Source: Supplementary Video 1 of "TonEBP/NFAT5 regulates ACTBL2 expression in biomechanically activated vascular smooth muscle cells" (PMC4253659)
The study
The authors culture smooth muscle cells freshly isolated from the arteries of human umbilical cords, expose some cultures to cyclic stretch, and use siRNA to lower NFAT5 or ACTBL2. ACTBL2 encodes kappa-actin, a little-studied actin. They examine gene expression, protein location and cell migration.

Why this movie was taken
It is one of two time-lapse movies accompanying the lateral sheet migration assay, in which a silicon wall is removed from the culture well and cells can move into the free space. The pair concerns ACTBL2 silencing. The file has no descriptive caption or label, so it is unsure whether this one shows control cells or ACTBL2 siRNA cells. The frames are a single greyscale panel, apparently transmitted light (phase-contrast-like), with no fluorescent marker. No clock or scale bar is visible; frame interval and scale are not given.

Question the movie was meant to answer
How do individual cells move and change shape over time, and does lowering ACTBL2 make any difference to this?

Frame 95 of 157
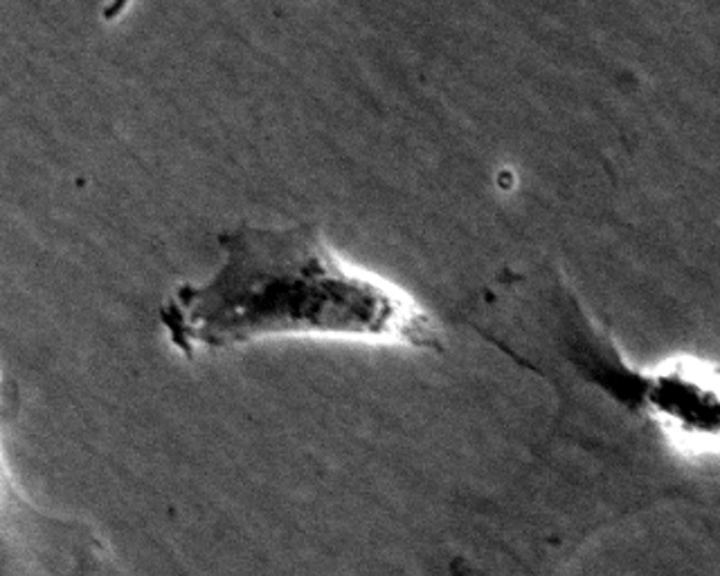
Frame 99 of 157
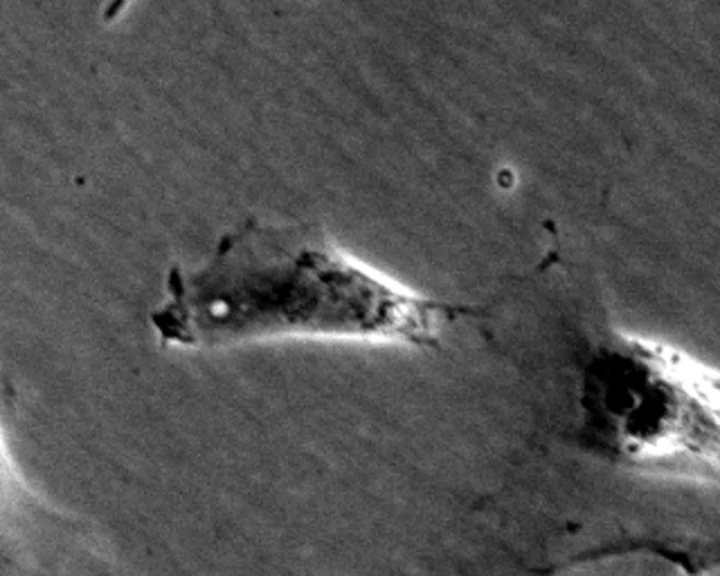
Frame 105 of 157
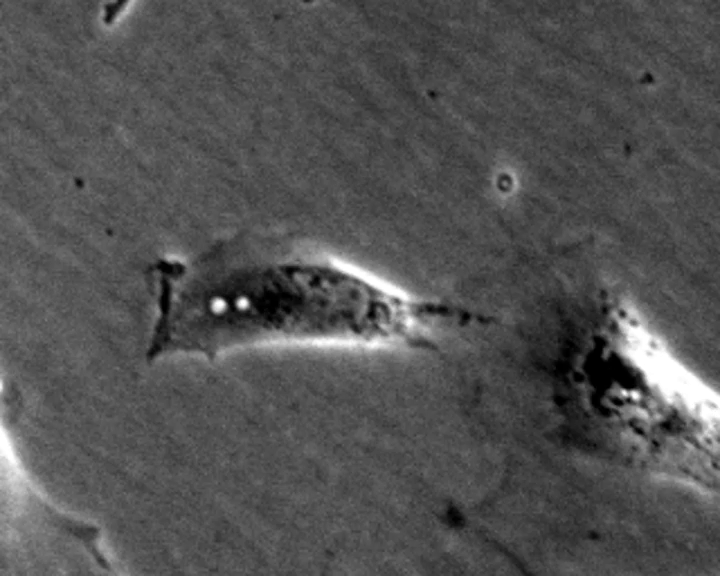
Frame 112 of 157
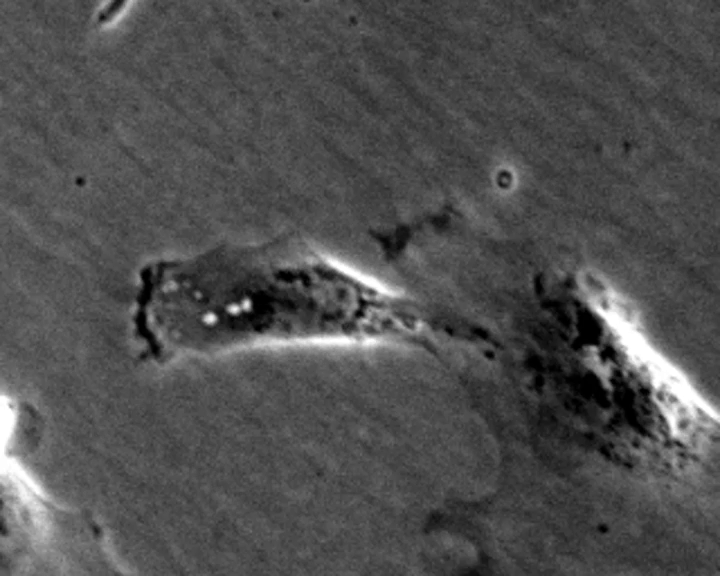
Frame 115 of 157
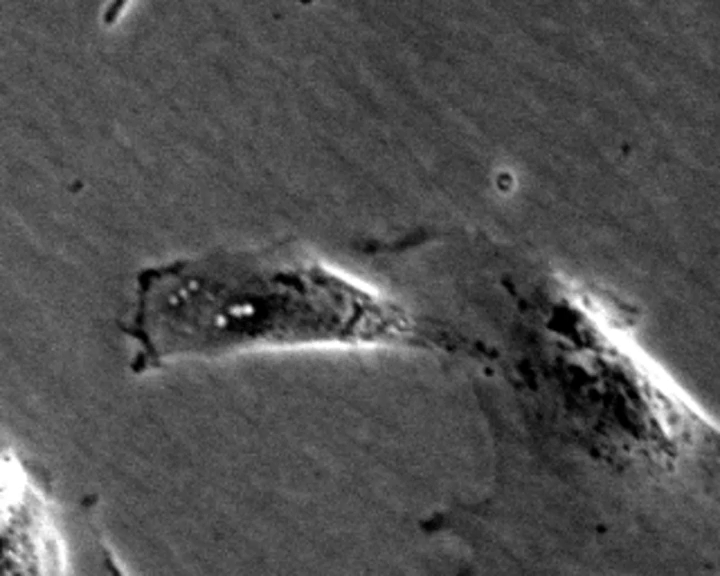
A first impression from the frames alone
After contact the first cell's tail seems to grow backward onto the neighbour, with granule-like beads along it. Seen: through frame 95 the held rear corner is a short spike at a nearly fixed place. From frames 97-99 a dark strand reaches backward over the neighbour's sheet. By frames 105-118 it extends well behind the old corner and carries dark beads that line up with the neighbour's own granules. The front gains little ground in this period, so forward stretching alone does not explain a tip that lies further back. Inference: the neighbour may pull the tail rearward, the first cell may extend a new process from its rear, or the strand may belong to the neighbour. Cells joined by thin membrane bridges can exchange organelles (established in other cell types), so granule transfer is possible but not shown. The notes treated the strand as passively anchored and did not address its rearward extension.

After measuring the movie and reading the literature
Beads stream backward where two muscle cells touch
In one contact between two muscle cells, a dark strand appears when the following cell's sheet reaches the back of the cell ahead, and dark beads then move along it toward the follower, but the movie cannot show which cell owns or moves them.

Two tests needed to name the cause cannot be run on one grey movie: labelling one cell to learn who owns the beads, and blocking actin flow to learn what moves them. A third, run here, came out against the simplest cause. What follows is one contact between two control cells.

A crawling arterial muscle cell trails a rear corner while the thin sheet of a second cell approaches from behind. The first reader saw the tail grow backward over the neighbour with beads along it.

Dark signal does lie about 50 px behind the old corner, and it moves. In frames 98-112 the best shift is rearward by 3 px or more in 13 of 14 frame pairs, against 2 of 17 before contact. Mean speed is about 6 px/frame, while the neighbour's own granules move the other way at 4. Background jitter is at most 2.2 px without trend. The number of beads is not secure: a tracker found four rearward tracks, but also four when mirrored, and other trackers were weak.

The description needs two corrections. The strand lies on the flank above the held corner, and the spike stays visible beside it. It does not lengthen gradually: it is there in frame 97, one real interval after the neighbour's edge was seen approaching, and joins that edge in a Y in frame 98.

The timing suggests that the neighbour pulls material inward at the contact, at a speed like that of bright vesicles in the first cell's front. I give this about 45%. Against it, none of seven lanes elsewhere in the neighbour's sheet shows inward flow, though that sheet has little texture to follow. A process pushed out by the first cell, with its own granules, gets about 30%. Which cell owns the beads, what drives them, and whether anything passes between cells are all untested; passage gets about 5%. The beads are dark, whereas macropinosomes are phase-bright.

The supplement identifies this movie as the control. The passages and Figure 4 do not mention the event. Video 2 shows no contact in sampled frames, so repetition is untested. The nearest opened paper describes coupled actin flow in colliding fly blood cells, but not for front-to-rear contacts. What remains new is a single bead lane at such a contact in smooth muscle cells.

Next: two-colour membrane labels with a lysosome or mitochondrial dye in one cell, over many contacts.

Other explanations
(1) Cell 1 extends a rear process and moves its own granules along it, about 30%. For: tracks start at x about 425-445, near its bright rear (#34, #37); no comparable flow in the neighbour's sheet (#37). Against: the strand appears at full length together with the neighbour's edge (#5, #22).
(2) Neighbour granules or edge structures merely overlapping and moved by its own transport, not a pull on cell 1, about 10%. For: the beads become indistinguishable from its granules in frames 114-126 (#5, #13). Against: its tracked granules move the other way, -4 px/frame (#23).
(3) Passive stretching of an anchored tail, about 5%. Against: rearward motion in the laboratory frame; the spike remains separate (#5, #34, #37).
(4) Actual passage of cell 1 organelles into the neighbour, about 5%. No direct evidence; one grey channel cannot separate it from overlap.
(5) Macropinosomes, about 3%. Against: phase-bright by PMC4689489 (#35); the beads are dark.
(6) Migrasomes or retraction-fibre beads, about 2%. Against: the beads move at once on a fresh strand.
Drift and duplicate frames are excluded as the cause of the motion (#4, #15, #23).

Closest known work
Nearest opened: PMC4398973 (passages, #27), colliding fly hemocytes. Same: a linear structure forms on contact and cell-to-cell coupling of actin flow is proposed. Differs: lamella-to-lamella collision; the fibre did not form when a cell hit another's rear; flow slowed along it; no bead stream reported in the passages read. Left as new: a rearward dark-bead lane at a front-to-rear contact of smooth muscle cells, one event, mechanism unknown.
PMC4536488 (opened, passages, #32): contact-dependent transfer of labelled cargo in HeLa cells; same kind as the transfer reading, but with labels.
PMC4476149 (opened, passages, #36): nanotubes in microvascular endothelial cells carrying lipid droplets; notes origin by dislodgement or retraction.
PMC11473597 (opened, passages, #33): migrasomes on retraction fibres, possible uptake by other cells.
PMC4689489 (opened, passages, #35): macropinosomes move inward but are phase-bright.
PMC5833423 (abstract only, #31): mitochondria in nanotubes between heart cells.
Searches for smooth muscle nanotubes or organelle exchange (#17, #24, #25, #31) showed no matching smooth-muscle report among their top results.

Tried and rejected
Measurements that went against the reading: 0 of 7 lanes elsewhere in the neighbour's sheet show inward flow, and the upper lanes move outward (#37); a mirrored ridge search found as many tracks (4) as the forward search (4) (#37); automatic tracking gave 2 against 0-1 in shuffles (#21); hand-seeded linking lost 3 of 5 seeds early and one later chain may swap beads (#15); 1 of 14 frame pairs in the lane goes the other way (#37); the frame-shuffle test was also p<1/300 for the pre-contact and comparison lanes, so it shows only frame-to-frame continuity and is not used as evidence for direction (#23); strand darkness already rose in frames 93-95 (#34), so it is not a clean onset marker. Segmentation of the front failed (#14); debris templates were replaced by background registration (#6, #15). Video 2 has no contact to compare (#7, #20, #38).

